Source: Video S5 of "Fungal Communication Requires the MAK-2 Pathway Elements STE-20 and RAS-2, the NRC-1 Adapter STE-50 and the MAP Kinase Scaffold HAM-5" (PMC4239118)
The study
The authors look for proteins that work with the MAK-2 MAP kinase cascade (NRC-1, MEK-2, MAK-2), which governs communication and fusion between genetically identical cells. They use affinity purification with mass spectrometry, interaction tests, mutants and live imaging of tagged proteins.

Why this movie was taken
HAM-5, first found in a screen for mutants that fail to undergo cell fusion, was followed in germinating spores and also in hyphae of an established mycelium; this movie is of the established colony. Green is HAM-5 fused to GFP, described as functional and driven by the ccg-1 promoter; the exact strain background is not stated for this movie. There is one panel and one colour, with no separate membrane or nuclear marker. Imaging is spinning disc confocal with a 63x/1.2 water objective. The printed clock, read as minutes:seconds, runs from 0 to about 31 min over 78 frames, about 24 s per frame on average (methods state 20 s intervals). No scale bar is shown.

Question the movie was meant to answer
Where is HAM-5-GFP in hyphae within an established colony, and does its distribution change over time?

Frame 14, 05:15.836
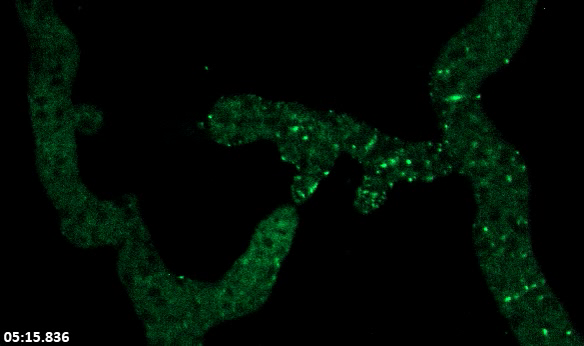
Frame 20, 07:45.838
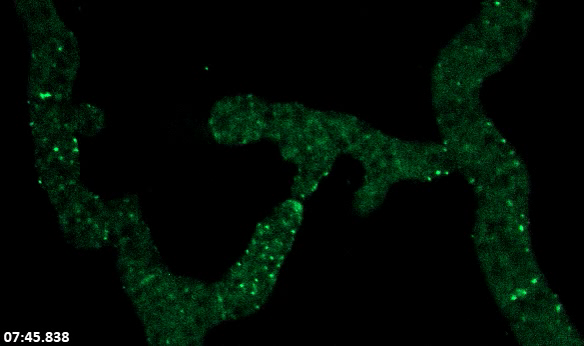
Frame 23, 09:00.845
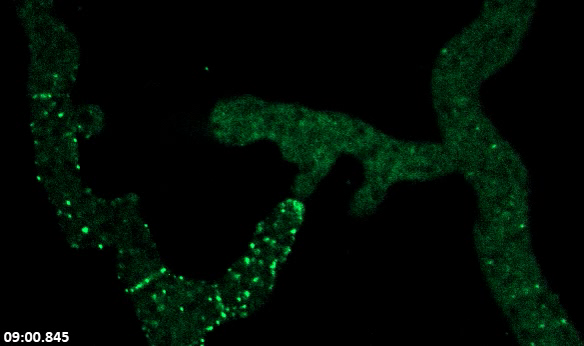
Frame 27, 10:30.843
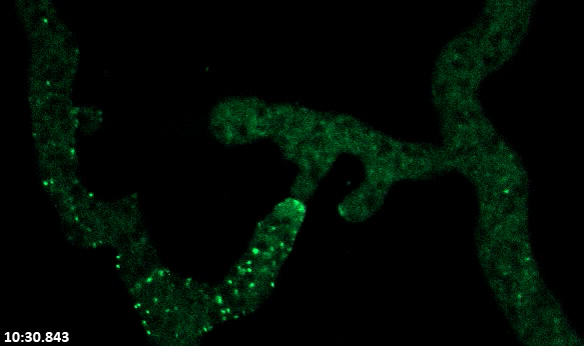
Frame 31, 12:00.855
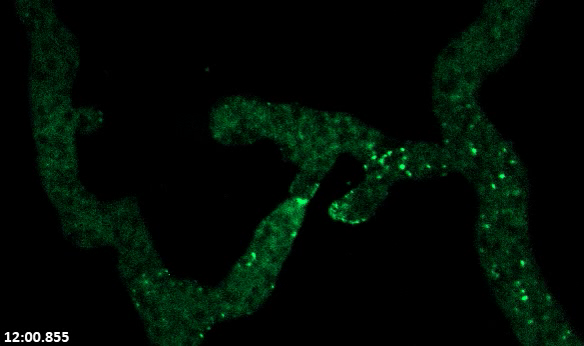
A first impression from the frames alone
Much of the approach toward a partner occurs while the approaching tip lacks clustered HAM-5. Seen: the lower apex tapers and closes the gap at about 5:15-6:00, when it is diffuse and the slender tip is loaded. The side bud hooks toward the lower tip mainly between about 7:45 and 10:30, when it is mostly diffuse and the lower tip is loaded, and it closes the last gap at about 16:30-17:45 in the same combination. Extension looks smaller through most of the bud's loaded phase, although it does not stop at 10:30-12:00. Known: the two partners alternate between two signalling states. Inference: the HAM-5-loaded state may be for sensing and the diffuse state for growth, or a loaded partner may attract a diffuse one.

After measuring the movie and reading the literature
Tip growth bursts just before HAM-5 clusters
In one closely measured fungal side bud growing to meet its partner, growth came in bursts that began while the signalling scaffold HAM-5 was spread out and faded as HAM-5 finished clustering about two minutes later; three more tips show the same order but too weakly to settle it.

What the claim still needs comes first: an outline independent of HAM-5, many more cycles, a non-communicating control tip, a focus control and an SO or secretion reporter. None is available here, so timing can be described but cause cannot.

Neurospora cells about to fuse take turns: HAM-5, the MAK-2 scaffold, clusters in one partner while diffuse in the other. The first reader noticed that a tip seems to approach mostly while its own HAM-5 is diffuse, and suggested clustered means sensing and diffuse means growth.

I traced one side bud in Video S5. Its growth is pulsed. It surges near 3:45 and near 10 min, nearly stops after each surge, and starts a third that carries it into the lower tip at about 17 min. By distance the reader is right: 71% of the advance falls in diffuse frames. By speed the two-state idea fails: 4.56 px/min diffuse, 4.42 loaded, with almost no zero-lag correlation. Phase matters: growth begins while HAM-5 is diffuse, is fastest as clusters start to form, and fades as they mature. Speed leads clustering by about two minutes.

The first gap was misread in part. The slender tip crosses most of it at 3:00-5:00 as its own clusters assemble; the lower apex follows while diffuse.

In germlings, both S2 tips and one S4 tip show the same order, making 4 of 4 usable HAM-5 tips. Only the bud passes a surrogate test in both position versions; the others give p of 0.02-0.20, and the first S2 analysis, damaged by dropouts, showed no lead. A short MAK-2 record (S3) goes the other way, and a short STE-50 record (S1) does not help.

Cytoplasm dims and caps brighten as clusters form, giving visible false retractions. Bud pulses exceed 20 px against 1-3 px between thresholds, so the bud survives this; the germlings may not. Focus remains open.

My inference, untested, is that extension belongs to the switch from the SO state to the HAM-5 state, given opposite phases in Fig. S4C. Partner-driven and internal oscillators cannot be separated.

The source paper shows frames of this movie but, in what I read, does not measure growth against HAM-5 phase. I did not open the Fig. 3 image. Wernet 2023 already reported anti-phasic growth in Arthrobotrys dialogue. What is left as new is the lag in Neurospora, clear in one tip.

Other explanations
1. Outline artefact: cytoplasm dims and the cap brightens as clusters form, moving a threshold edge. It does happen: false retractions of the bud half-maximum outline at 6 and 19 min, and of the S2 and S4 tips when dim. Bud pulses are over 20 px, fixed thresholds 8 and 15 mostly differ by 1-3 px and the half-maximum front agrees. A never-retract position keeps the lead but does not cure cap brightening. Main cause for the bud 0.1; for germlings 0.35.
2. Focus: the bud tip is blurry at about frames 20-26, so the timing of pulse two could be distorted. Not excluded; 0.15.
3. Loaded partner attracts diffuse one: the slender tip and bud, in one compartment, pulse together at 3-5 min, which neither favours nor excludes it; 0.35.
4. Autonomous Ca2+/exocytosis growth oscillator entrained with signalling: compatible with Wernet 2023; 0.35. Rivals 3 and 4 are two versions of the best explanation and cannot be separated here.
5. Coincidence over few cycles: bud 0.1; other three tips 0.35.

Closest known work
Nearest: PMC10522335 (Wernet 2023, opened in part), Arthrobotrys flagrans. Single hyphae show signal oscillations in phase with growth; in the dialogue, Ca2+ and chitin synthase oscillate together, indicating anti-phasic growth of the two hyphae, period about 104 s. Same: stepwise growth coupled to the dialogue. Left as new: Neurospora, tip position measured directly, and a roughly 2 min lead of extension over HAM-5 clustering (1 clear tip, 3 weak).
PMC13075794 (EOP-1, 2026, opened in part): N. crassa, about 8 min, autonomous oscillation, discusses Wernet; no tip-extension measurement in passages read.
PMC4238974 (Jonkers 2014, opened in part): HAM-5/MAK-2 co-oscillation in germlings and hyphae; no growth-rate phase in passages read.
PMC6455062 (review, opened in part): sender/receiver ping-pong model, about 4 min alternation; no growth-rate phase in passages read.

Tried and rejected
Two-state split of bud speed: equal means and near-zero r at zero lag, rejected. First S2 correlations did not support a lead: left best r 0.16 at -2.1 min, right best r 0.35 at 0 min; both were spoiled by segmentation dropouts. I repeated them with the lowest threshold, one dropout interpolated and an absolute tip-intensity signal; this changed analysis is exploratory. S4 upper in the first analysis: r 0.54 at 1.8 min. S4 lower bud: outlines failed, unused. S3 right: too few valid frames. S1 and S3 left: under one usable cycle, and not supportive. S6: tips meet by about frame 7 and STE-20 is steady. First kymograph and rate scripts errored and were rerun. Searches found no direct Neurospora growth-phase measurement, but cover only PMC titles and abstracts.

